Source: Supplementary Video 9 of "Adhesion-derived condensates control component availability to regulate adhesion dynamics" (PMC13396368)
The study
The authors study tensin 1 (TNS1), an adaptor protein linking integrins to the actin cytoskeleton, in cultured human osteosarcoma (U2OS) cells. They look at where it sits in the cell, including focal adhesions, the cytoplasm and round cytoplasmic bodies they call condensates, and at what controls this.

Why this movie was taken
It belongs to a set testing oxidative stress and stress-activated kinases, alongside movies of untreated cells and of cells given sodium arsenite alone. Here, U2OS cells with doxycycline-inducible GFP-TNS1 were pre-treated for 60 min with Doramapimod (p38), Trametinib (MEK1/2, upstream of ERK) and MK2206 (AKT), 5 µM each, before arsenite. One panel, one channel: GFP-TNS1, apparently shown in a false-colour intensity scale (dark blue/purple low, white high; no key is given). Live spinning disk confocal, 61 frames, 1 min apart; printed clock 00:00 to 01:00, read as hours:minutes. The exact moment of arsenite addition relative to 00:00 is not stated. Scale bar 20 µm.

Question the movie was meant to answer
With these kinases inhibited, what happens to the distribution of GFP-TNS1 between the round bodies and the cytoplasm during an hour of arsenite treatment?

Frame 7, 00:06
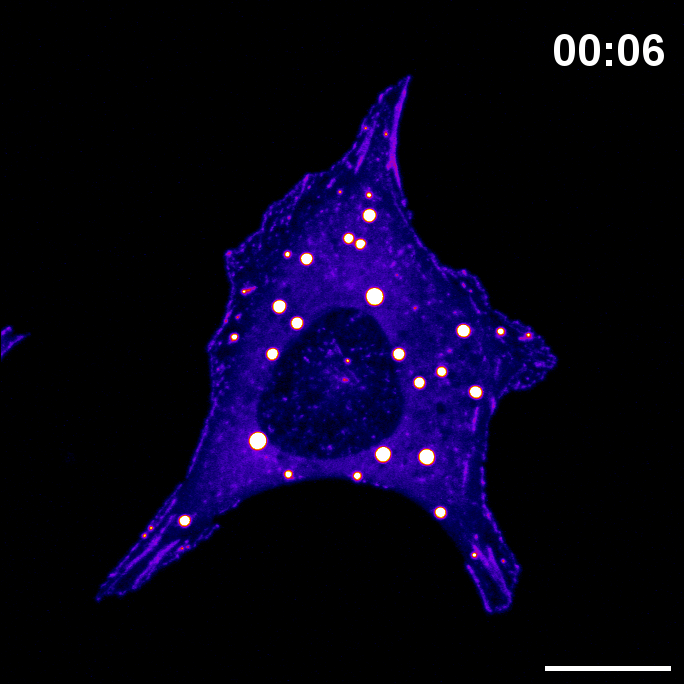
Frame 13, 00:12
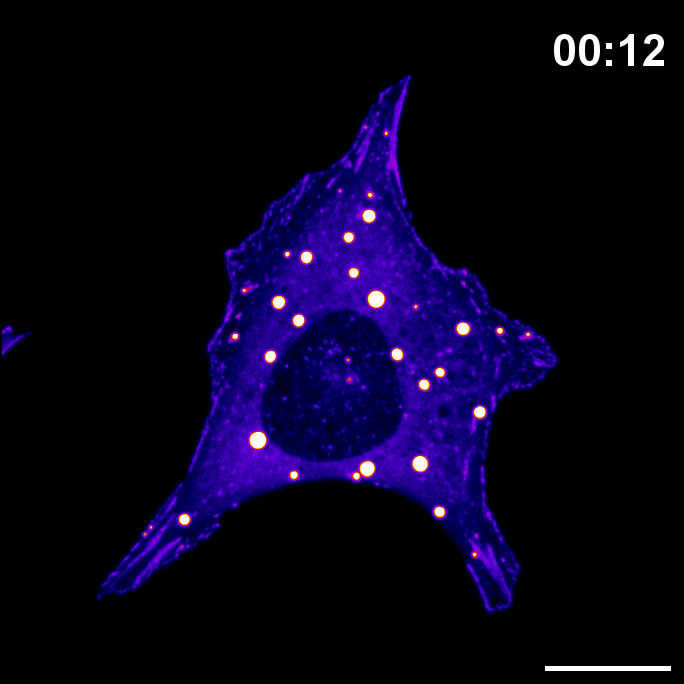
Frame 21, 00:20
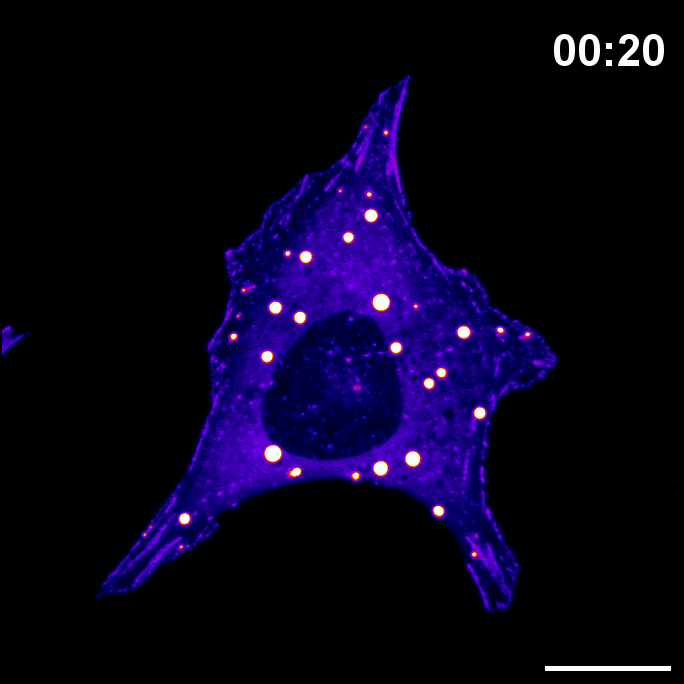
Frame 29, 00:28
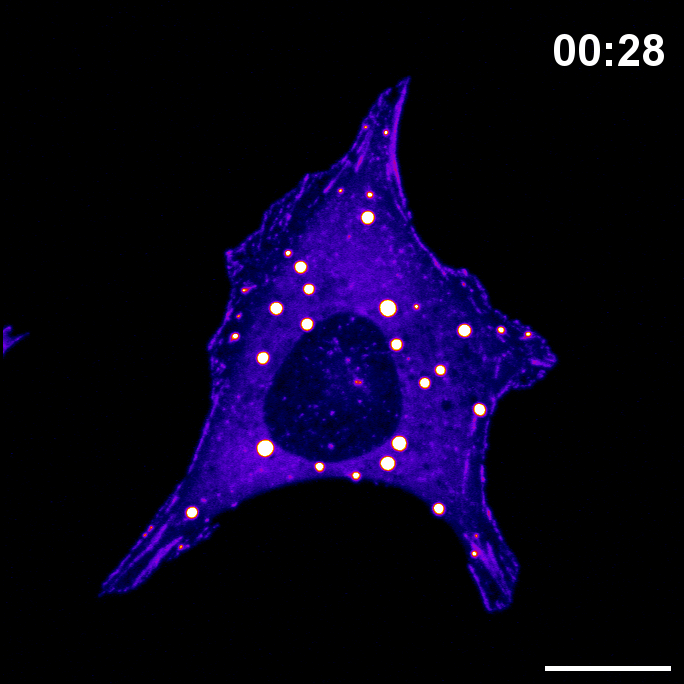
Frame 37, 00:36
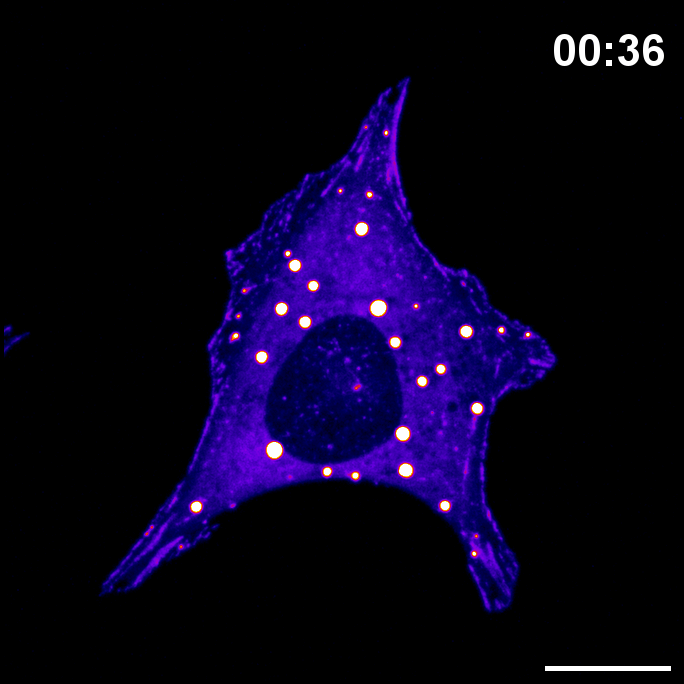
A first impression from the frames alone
A micrometre-scale condensate relocates nearly 10 µm within one or two minutes, then parks. A condensate that had been nearly stationary since about 00:09 is absent at 00:24, while a body of similar size appears about 9-10 µm away, nearer the nucleus, and then stays close by. No other large body is lost or gained, so one moving object is the simplest reading. Passive diffusion of such a large object through crowded cytoplasm should be far slower. Long pauses broken by a single run suggest motor-driven transport or sudden release of cytoskeletal tension. Frames 1 min apart do not show the path, so identity is inferred.

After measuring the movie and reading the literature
A parked protein droplet jumps ten micrometres
In one cell, one droplet of the adhesion protein tensin 1 sat almost motionless for over 15 minutes, then within one minute appeared about 10 µm away, where it stayed in the neighbourhood but jiggled far more; what moved it is untested.

The tests that would settle the cause, namely second-scale z-stacks with labelled microtubules or actin and drugs against them, cannot be run on these files. A test that could be run went partly against the most interesting reading: the one fast-moving droplet that I could follow in Video 4 left no spot behind and was not tightly pinned just before it ran.

What is seen is one event. In frame 23 a tensin 1 droplet lies at (348.5, 236.8). In frame 24 it is gone and one of equal size lies 9.74 µm away, nearer the nucleus. Droplet number and total area are unchanged and neighbours moved about a micrometre or less, so drift and bulk flow are excluded. No other paired move in the movie exceeds 4.1 µm. That it is the same droplet is inferred, since the path is not recorded.

Its behaviour changed too. Before, its one-minute mean square displacement was 0.006 µm2; afterwards 0.25 µm2, at unchanged size. It therefore did not simply park again. A faint tensin spot remained within a pixel of where it had sat, with a chance of about 0.5%. An anchor that let go would explain this, but so would an adhesion the droplet happened to lie above. In this cell 7 of 10 pinned segments, against 0 of 18 mobile ones, sat on bright spots; in Video 7 it was 0 of 2 and in Video 8 2 of 10. Of 8 vacated pinned sites here, 6 were left gradually and only this one by a long jump.

Motion was probably active. At the droplet's later mobility diffusion could not cover the distance. Video 4, at 5 s, shows a droplet covering about 6.5 µm in 25 s in a straight line and then staying (pixel size assumed). So fast runs occur in at least one other cell, without drug. Videos 7 and 8 show none comparable. Motors, tension release and local flow are not separated, and replacement of one body by another remains possible, since defocusing is seen in Video 4.

The paper says that near-adhesion condensates barely move and distal ones do; Figs 1 and 6 show no such jump, while Supplementary Fig. 1 could not be opened. The nearest work I opened describes tethered DCP1A condensates with rare microtubule-dependent jumps at about 0.2 µm/s; release from adhesions is known for tensin 3 and p130Cas. What remains new is a single mature tensin 1 droplet switching from pinned to mobile: a new case of a known kind.

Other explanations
1) Two bodies, one dissolving or leaving focus and another of equal size appearing in the same minute: 12%. For: in Video 4 a condensate visibly blurs out of focus; the Methods passages read do not say whether Video 9 is a projection or one plane. Against: equal area, same interval, no partial or blurred body in frames 22-25.
2) Passive diffusion after release: 15%. For: a neighbour of similar size moved 4.45 µm in one minute, frames 7-8. Against: negligible at the body's own later mobility.
3) Cytoskeletal tension snap or local flow: 20%, not separable from motors. Against: no collective movement of neighbours.
4) Fission of a neighbour plus loss of the original: below 3%; neighbour areas unchanged.
5) Splice or stage drift: excluded.
6) The residual spot is a compression ghost: unlikely; it lasts over 30 frames, and sites left by mobile bodies give contrast 2-28 against 132. It may however simply be an adhesion that the droplet lay above without being attached.

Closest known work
PMC12262303 (opened, passages), nearest: DCP1A condensates mostly ER-tethered, about 2% of steps microtubule-dependent jumps at about 0.2 µm/s between confined regions. Same stop-and-jump pattern and comparable speed; differs in protein, size (about 0.22 µm radius), stress and tether. 
PMC13396368 (source, opened in parts): near-adhesion condensates immobile, distal ones mobile; no switch by one body in the passages read.
PMC12637021 (opened, passages): small tensin-3 condensates form at adhesions and are released into cytoplasm.
PMC12201949 (opened, passages): p130Cas spots leave focal adhesions, enter cytoplasm and sometimes return.
PMC3132543 (not opened, search listing): microtubule motors in stress granule dynamics.
Left as new: only that one mature tensin-1 droplet switched from pinned to mobile with a jump of about 10 µm.

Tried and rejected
Nearest-body linking at a low threshold gave false jumps up to 74 µm and identity swaps; replaced by paired persistent disappearance/appearance, which recovers the visible event. A track meant for a neighbour locked onto the focal body and is not used. The Video 4 'switch' list depends on automatic linking among adhesions and is not used. The general idea that pinned droplets sit on bright spots failed to repeat in Videos 7 and 8 and in the Video 4 runner. Abrupt losses in Video 8 (10 of 11 vacated sites) are not counted as jumps: condensates there shrink under arsenite, and none paired with a long move. No treatment effect is claimed: one field per condition.

